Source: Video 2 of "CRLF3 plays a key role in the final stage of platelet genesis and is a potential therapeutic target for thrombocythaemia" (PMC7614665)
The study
The authors use mice lacking the gene Crlf3, together with cultured mouse and human megakaryocytes, to ask what CRLF3 does in the making of platelets. Megakaryocytes are the large bone marrow cells that produce platelets.

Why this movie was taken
It shows megakaryocytes inside the marrow of a living animal, to set beside those in culture. An anaesthetised Crlf3-/- mouse is filmed through the exposed fronto-parietal skull by two-photon intravital microscopy; Video 1 is the matching wild-type control. Green is anti-GPIX, which labels megakaryocytes and platelets. Red is tetramethylrhodamine dextran plus anti-CD105, which together label the bone vasculature. Single panel, one image every 5 s; the printed clock (min:s) runs from 11:40 to 23:15, so the clip does not start at zero. Scale bar 50 µm. The frames carry no genotype label; it comes from the supplement's legend.

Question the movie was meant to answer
How do megakaryocytes lacking CRLF3 behave beside the marrow vessels over time, and how does this compare with control animals?

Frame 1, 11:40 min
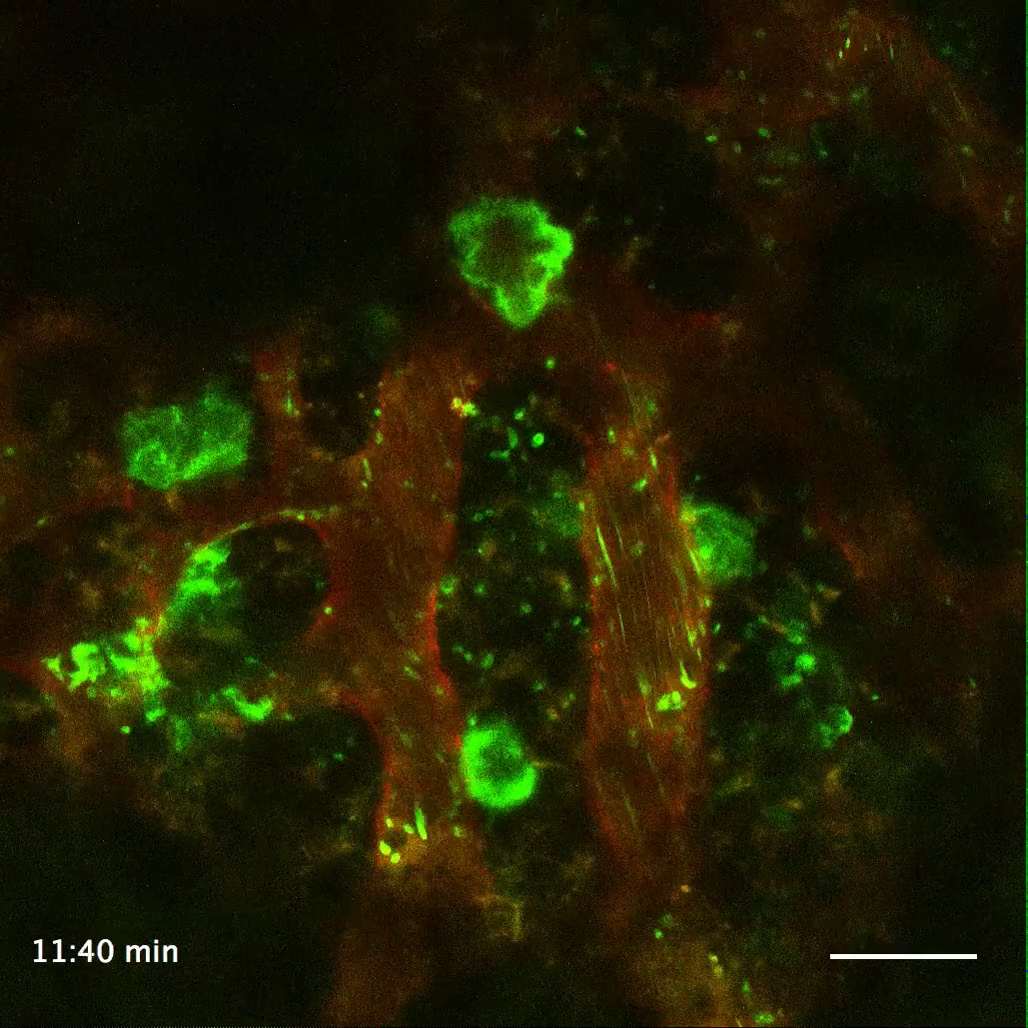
Platelets are made here in skull marrow, where megakaryocytes settle against sinusoids, wide, thin-walled vessels that carry new blood cells away. In work on normal mice, a mature megakaryocyte pushes extensions through the endothelium, as thin proplatelets or, more often in one electron microscopy study, as protrusions over 3 µm wide; these detach and become platelets, with flow probably not the only force (PMC6211653). The movie asks whether megakaryocytes without CRLF3 still do this, and at what pace; the comparison needs the wild-type film.

The sinusoids are perfused: dextran fills the main channels, roughly 25-40 µm wide, and GPIX-positive streaks run along their axis, as expected of platelets moving while the laser scans. Brighter, compact GPIX-positive bodies in both main vessels may be slower or wall-attached platelets or larger megakaryocyte fragments.

Several megakaryocytes, about 25-40 µm across, are still whole. One is round and touches a sinusoid wall, with anti-GPIX outlining its surface around a dark interior; another, above the fork between the vessels, has a deeply lobed edge. Beside the left-hand side branch, GPIX-bright material is instead broken into irregular clumps, with a thin strand along the vessel wall. This is probably a megakaryocyte extending or fragmenting at the endothelium, although a single optical section could cut one lobed cell into apparent pieces. One frame cannot show which.

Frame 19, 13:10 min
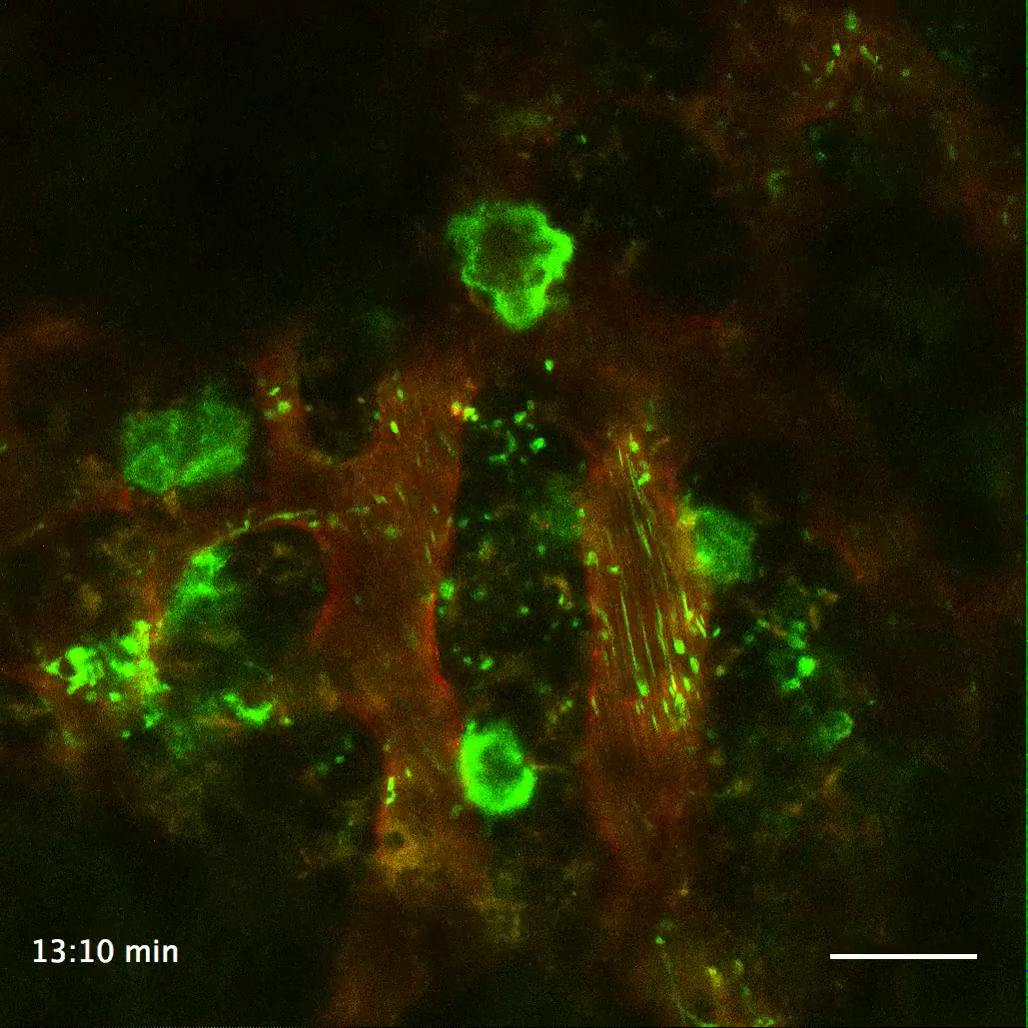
The megakaryocytes are holding still while platelets pass beside them. Over these 90 seconds the whole cells keep their outlines, including the round one against the sinusoid and the lobed one above the fork, and neither sends a visible protrusion into a vessel. The GPIX-bright clumps by the left-hand branch also stay in place, which argues against rapid fragmentation, though 90 seconds is short for proplatelet growth, which in normal mice can take many minutes.

The turnover is inside the sinusoids. The compact bodies low in the left vessel wash away and a few others appear; the cluster low in the right vessel rearranges near its far wall, while one body beside it in mid-vessel never moves. These are probably platelets or fragments held or slowed at the endothelium, while others in mid-stream still smear into streaks.

The thin strand joined to the clumps is a fixed structure. It keeps the same curved path for about 35 µm along the branch wall throughout, and a bright bead on its outer half creeps only about 4 µm toward the main sinusoid. Free platelets in flow would not linger like this, so the strand is probably a process of that megakaryocyte, perhaps a proplatelet, with a few platelets or beads at its outer end.

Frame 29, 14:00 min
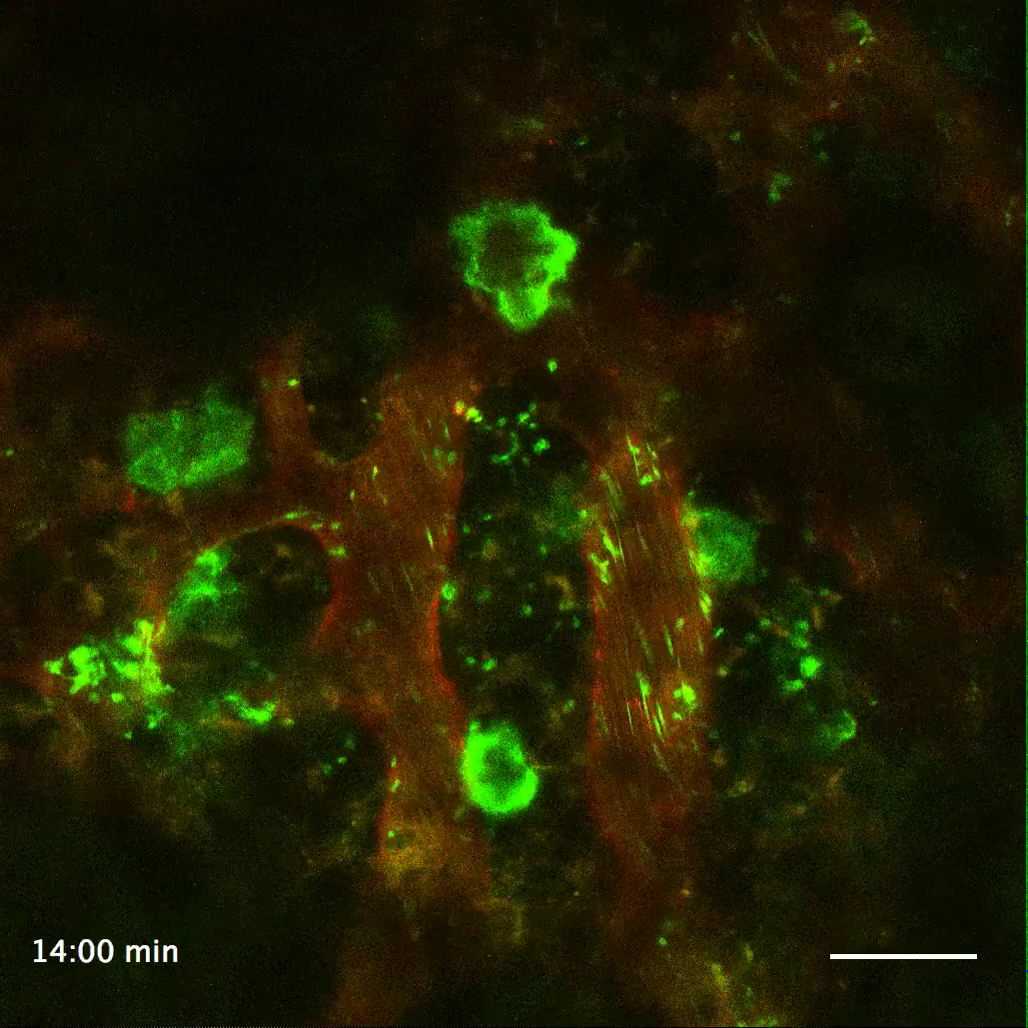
The Crlf3-/- megakaryocytes remain quiescent for another 50 seconds: the round cell on the sinusoid, the lobed cell and the clumps by the left branch all keep their shape, and none visibly releases a fragment. At this pace, any shape change is too slow to see over a minute, which alone says nothing about the effect of losing CRLF3.

The sinusoids stay perfused, with GPIX-positive platelets replaced within seconds. Low in the right vessel, the group near the far wall persists while its members rearrange, and the mid-vessel body stays put, so platelets or fragments are probably held there. Near 13:55 more bodies gather for a few seconds against the opposite wall, beside the edge of another megakaryocyte.

The small GPIX-positive bodies in the marrow between the vessels behave differently. They hold their positions, including a ring about 5 µm wide against the left sinusoid wall, so they are outside the flow. They could be megakaryocyte remnants, thin sections through processes, or labelled material taken up by macrophages.

The strand by the left branch keeps its path too; only the beads at its outer end, near the main sinusoid, change. That supports a process anchored to the clumped cell rather than a file of passing platelets.

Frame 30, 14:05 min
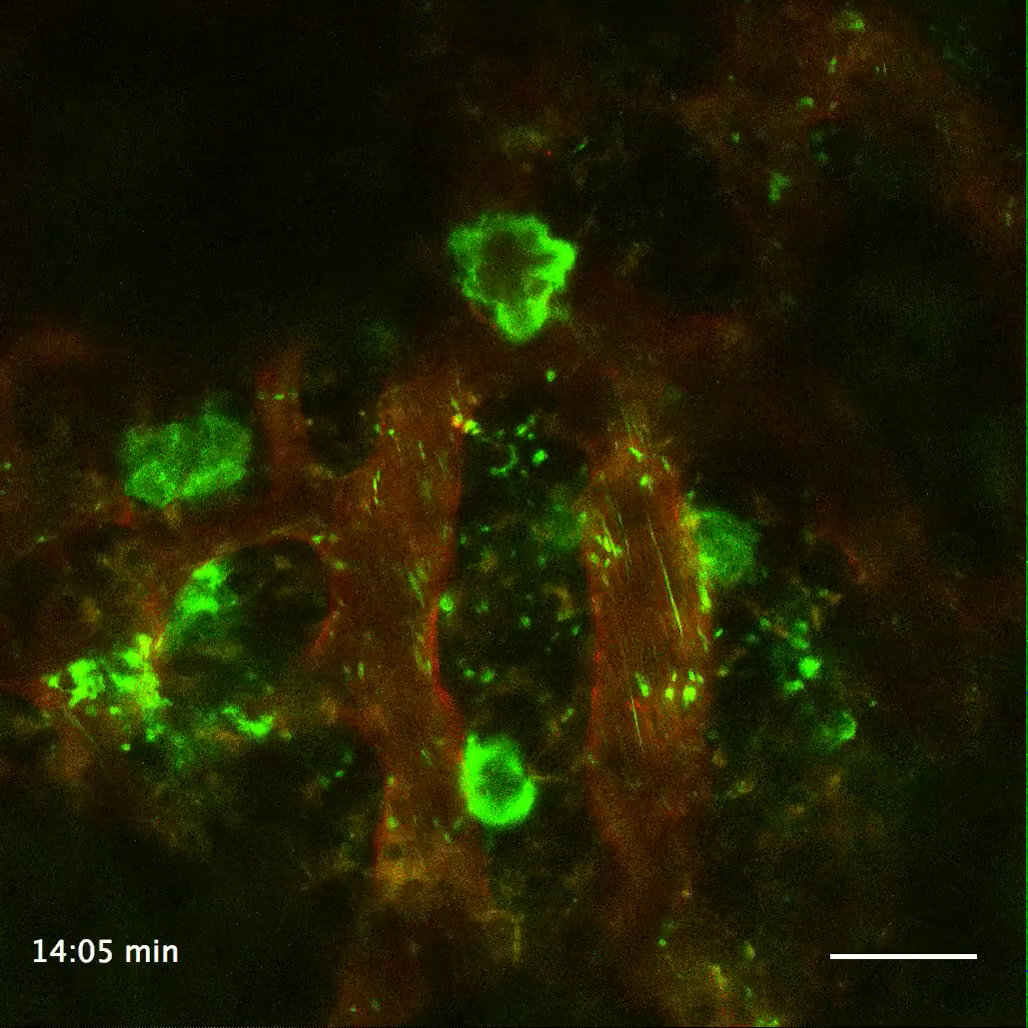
Blood flow is still the main activity; the Crlf3-/- megakaryocytes stay intact. Over these 5 seconds the round and lobed cells and the clumps by the left branch move about 4 µm together with the left sinusoid wall, keeping their outlines, while the right sinusoid has not yet moved. The displacement therefore fell in the middle of one scan. It is the tissue moving under the lens, not migration or proplatelet growth.

Most of the strand along the upper wall of the left branch dims in the same step, leaving a few compact bodies where the branch joins the main sinusoid. Because the tissue moved at that moment, probably slightly in depth too, the dimming does not show that the strand detached or that it was only a line of platelets.

Low in the right sinusoid, the cluster and streaks give way to a short row of compact GPIX-positive bodies from mid-stream to the far wall. The mid-stream member sits where a body has been since the start, so at least that one is held, probably on the roof or floor of the vessel. The others may be platelets or fragments that have slowed beside it.

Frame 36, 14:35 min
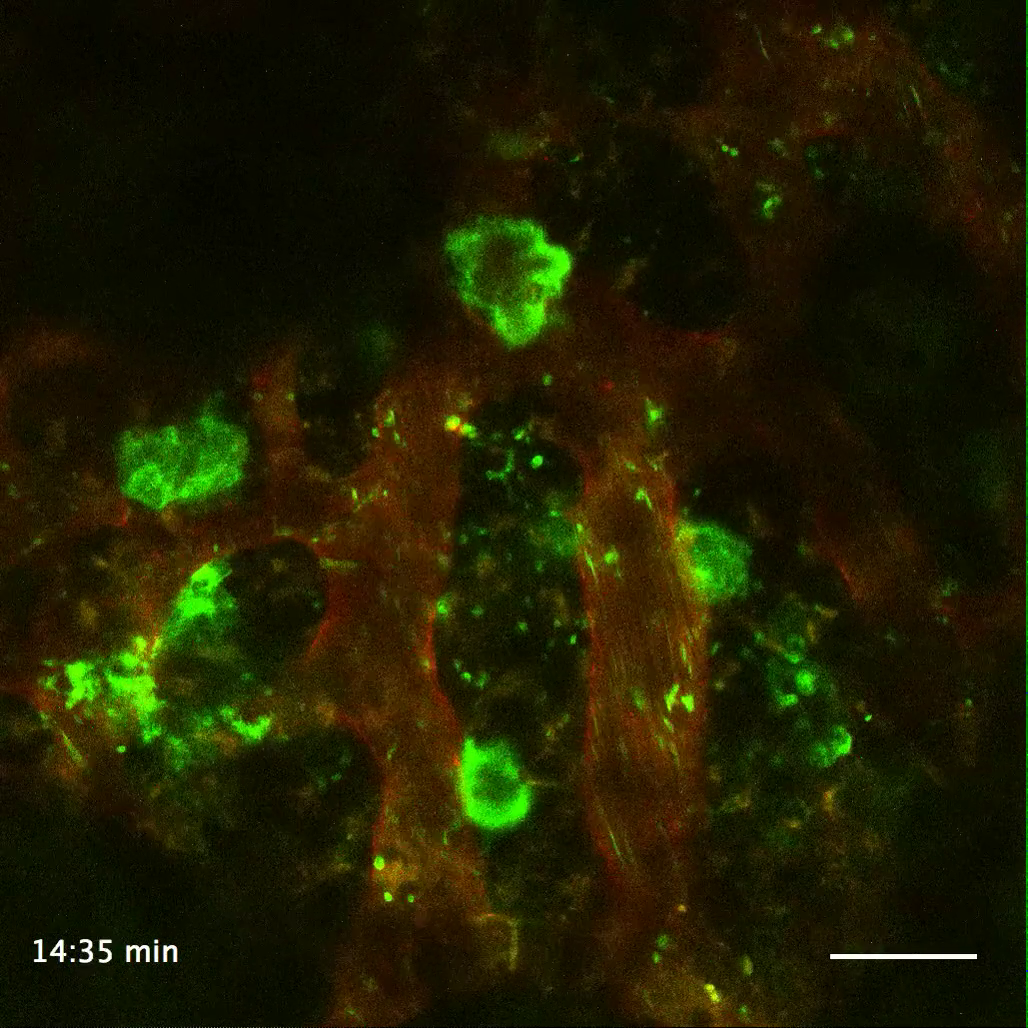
The Crlf3-/- megakaryocytes still release nothing visible over these 30 seconds. The round cell, the lobed cell, the clumps by the left branch and the paler cell against the far wall of the right sinusoid keep their outlines. At 14:10 the right-hand cells and vessel make the same 4-5 µm move that the left-hand ones made at 14:05, and nothing moves back afterwards. A lasting displacement of the whole field fits the animal or marrow settling better than breathing, pulsation or migration.

The compact GPIX-positive bodies low in the right sinusoid stay at nearly the same level while platelets streak past, although their number and shape vary and they briefly thin to about one bright body around 14:20. They are probably platelets or fragments held or slowed there. The vessel dims just below, so it may curve out of focus, and bodies that look mid-stream could sit on its roof or floor. Tethered proplatelet ends from a cell outside this plane remain possible, but no connecting shaft is visible.

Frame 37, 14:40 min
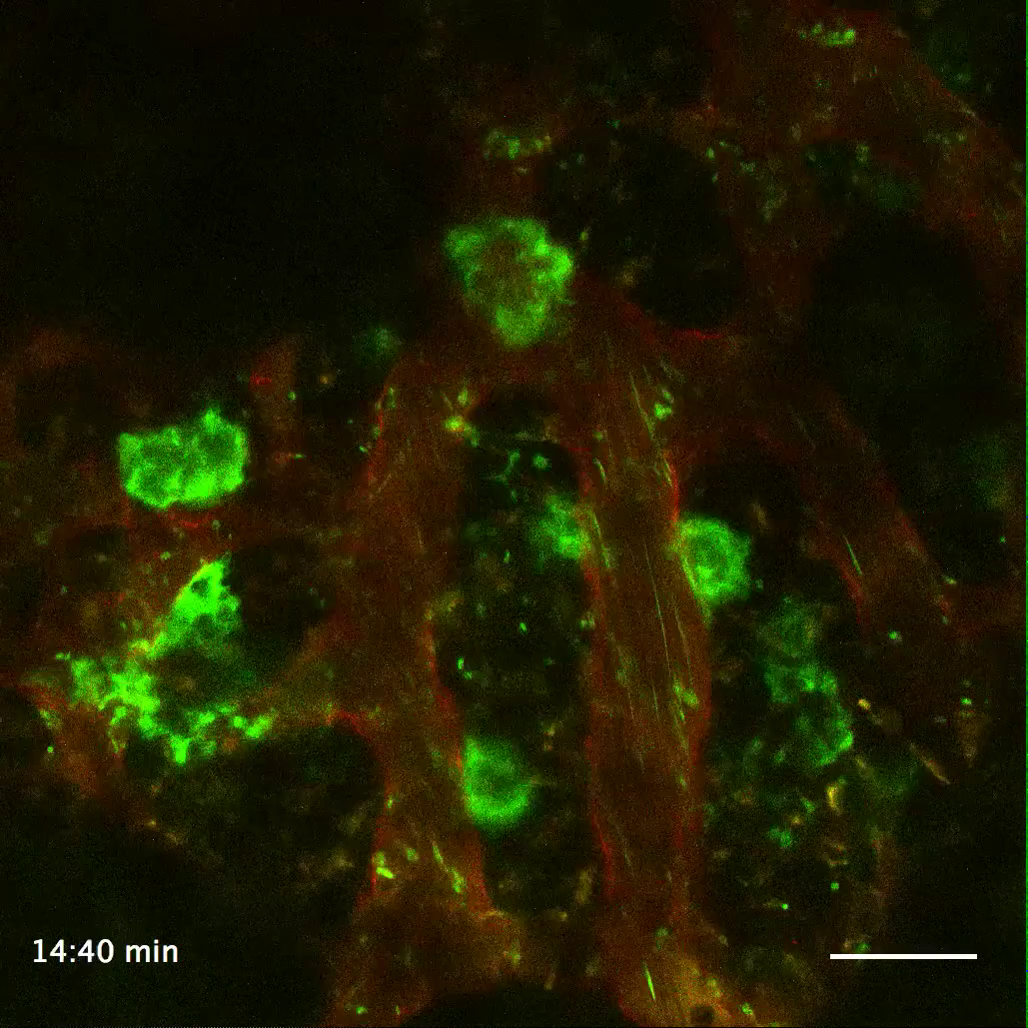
The Crlf3-/- megakaryocytes probably did not change shape in these 5 seconds. The tissue seems instead to have moved a few micrometres in depth, so the section now cuts the same cells at another level. Cells far apart change at once: the round cell on the sinusoid dims, the cell above the left branch sharpens, a cell cap between the two main vessels enlarges against the right sinusoid, and scattered GPIX-positive material beyond that vessel joins into a lobed outline.

The clumps by the left branch now look more continuous, with a broad GPIX-bright band along the vessel wall and a beaded lower edge. My "broken" description was therefore at least partly a sectioning effect; this is probably one very large, lobed or extending megakaryocyte, or two neighbours, spanning about 75 µm.

The lower right sinusoid is now in focus, and long platelet streaks show brisk flow. Most of its compact bodies have faded, which fits attachment to the roof or floor, though washout remains possible.

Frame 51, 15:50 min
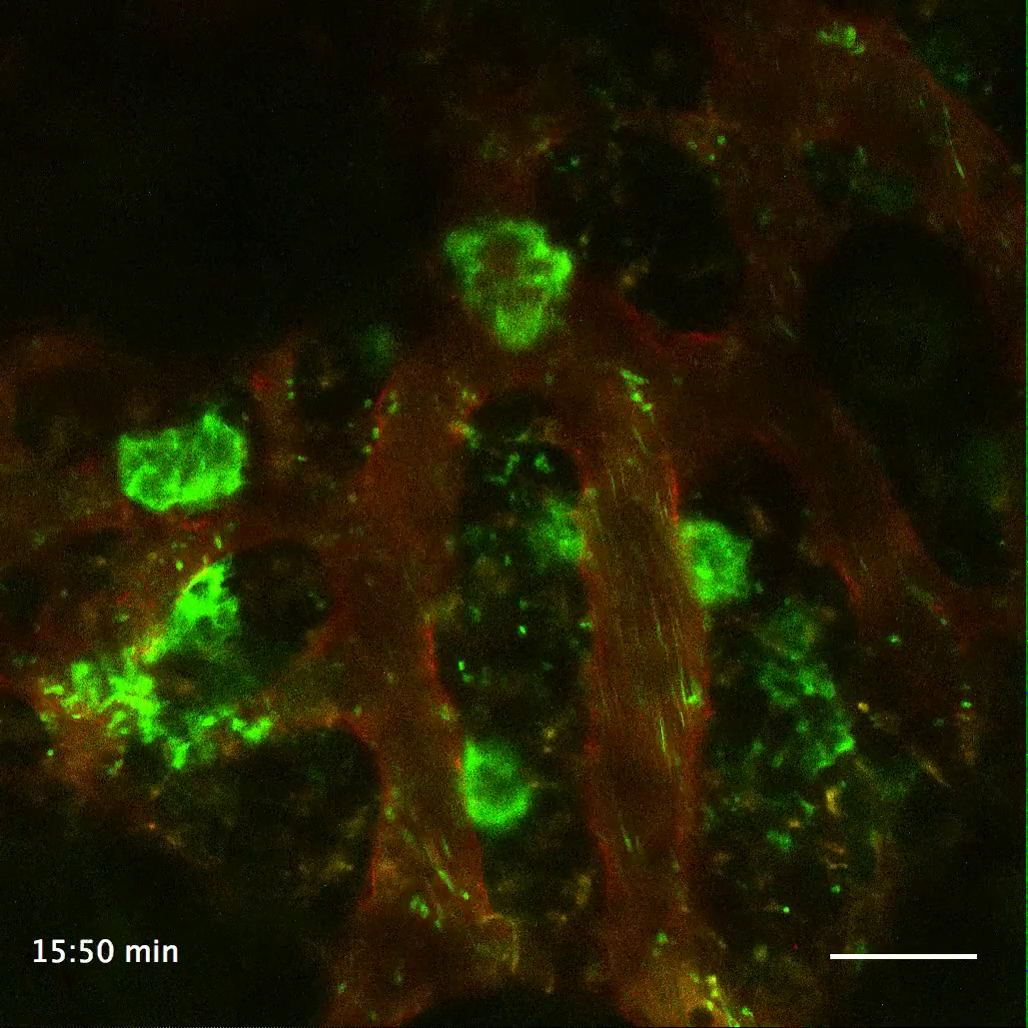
The Crlf3-/- megakaryocytes still hold their shape over these 70 seconds, with one possible exception. The lobed cell, the round cell, the cell above the left branch and the cap against the right sinusoid keep the outlines they gained at 14:40. The depth shift was therefore one lasting step, not a breath.

The possible exception is the large megakaryocyte, or pair, on the left branch. Its bulk is stable, but its outer end now carries beaded material reaching roughly 8 µm farther along the vessel. This appears only at the end and did not lengthen steadily, so passing or briefly attached platelets are as likely as a proplatelet. Short strands and specks in the vessel below come and go, and none can be traced to detachment. The strand along the branch wall is out of this plane, so it cannot be followed.

Bodies low in the left sinusoid wash through, whereas a compact one recurs near the same spot on the right sinusoid's far wall, probably a platelet or fragment held there.

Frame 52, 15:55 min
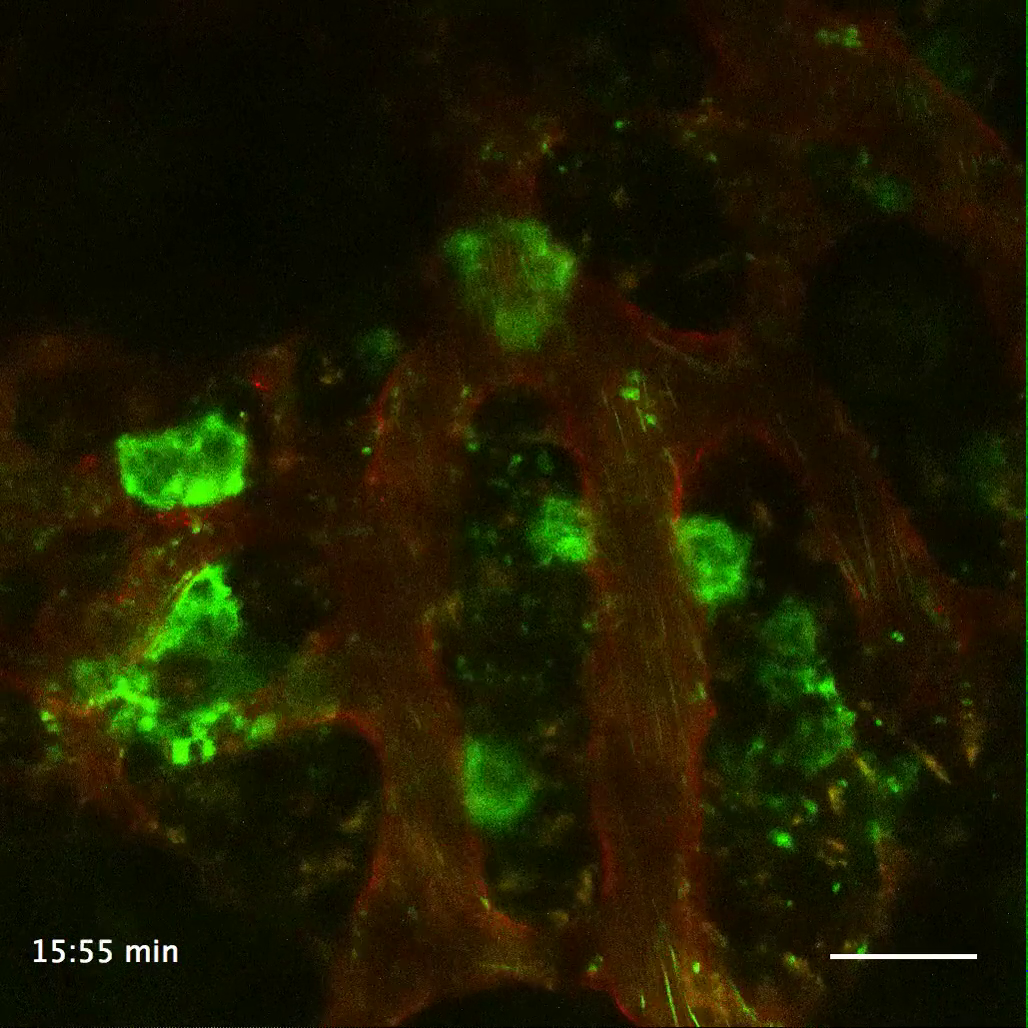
The Crlf3-/- megakaryocytes probably did not remodel in these 5 seconds; the marrow appears to have shifted in depth again. The round cell changes from a bright rim to a dimmer, filled disc, as if cut nearer its cap, and the lobed cell above the fork blurs. Meanwhile the cap against the right sinusoid grows, and the scattered material beyond that vessel joins into a lobed outline. This repeats the 14:40 pattern and takes the section farther the same way, so the tissue moves in jumps.

On the left branch, the beaded outer end fades and two blocky GPIX-bright bodies, about 5-6 µm wide, stand out on the cell's lower edge. With the plane moving, neither can be read as proplatelet retraction or budding; they may be lobes cut at another level.

Platelets still flow briskly, streaking along the right sinusoid and now visibly through the vessel beyond it.

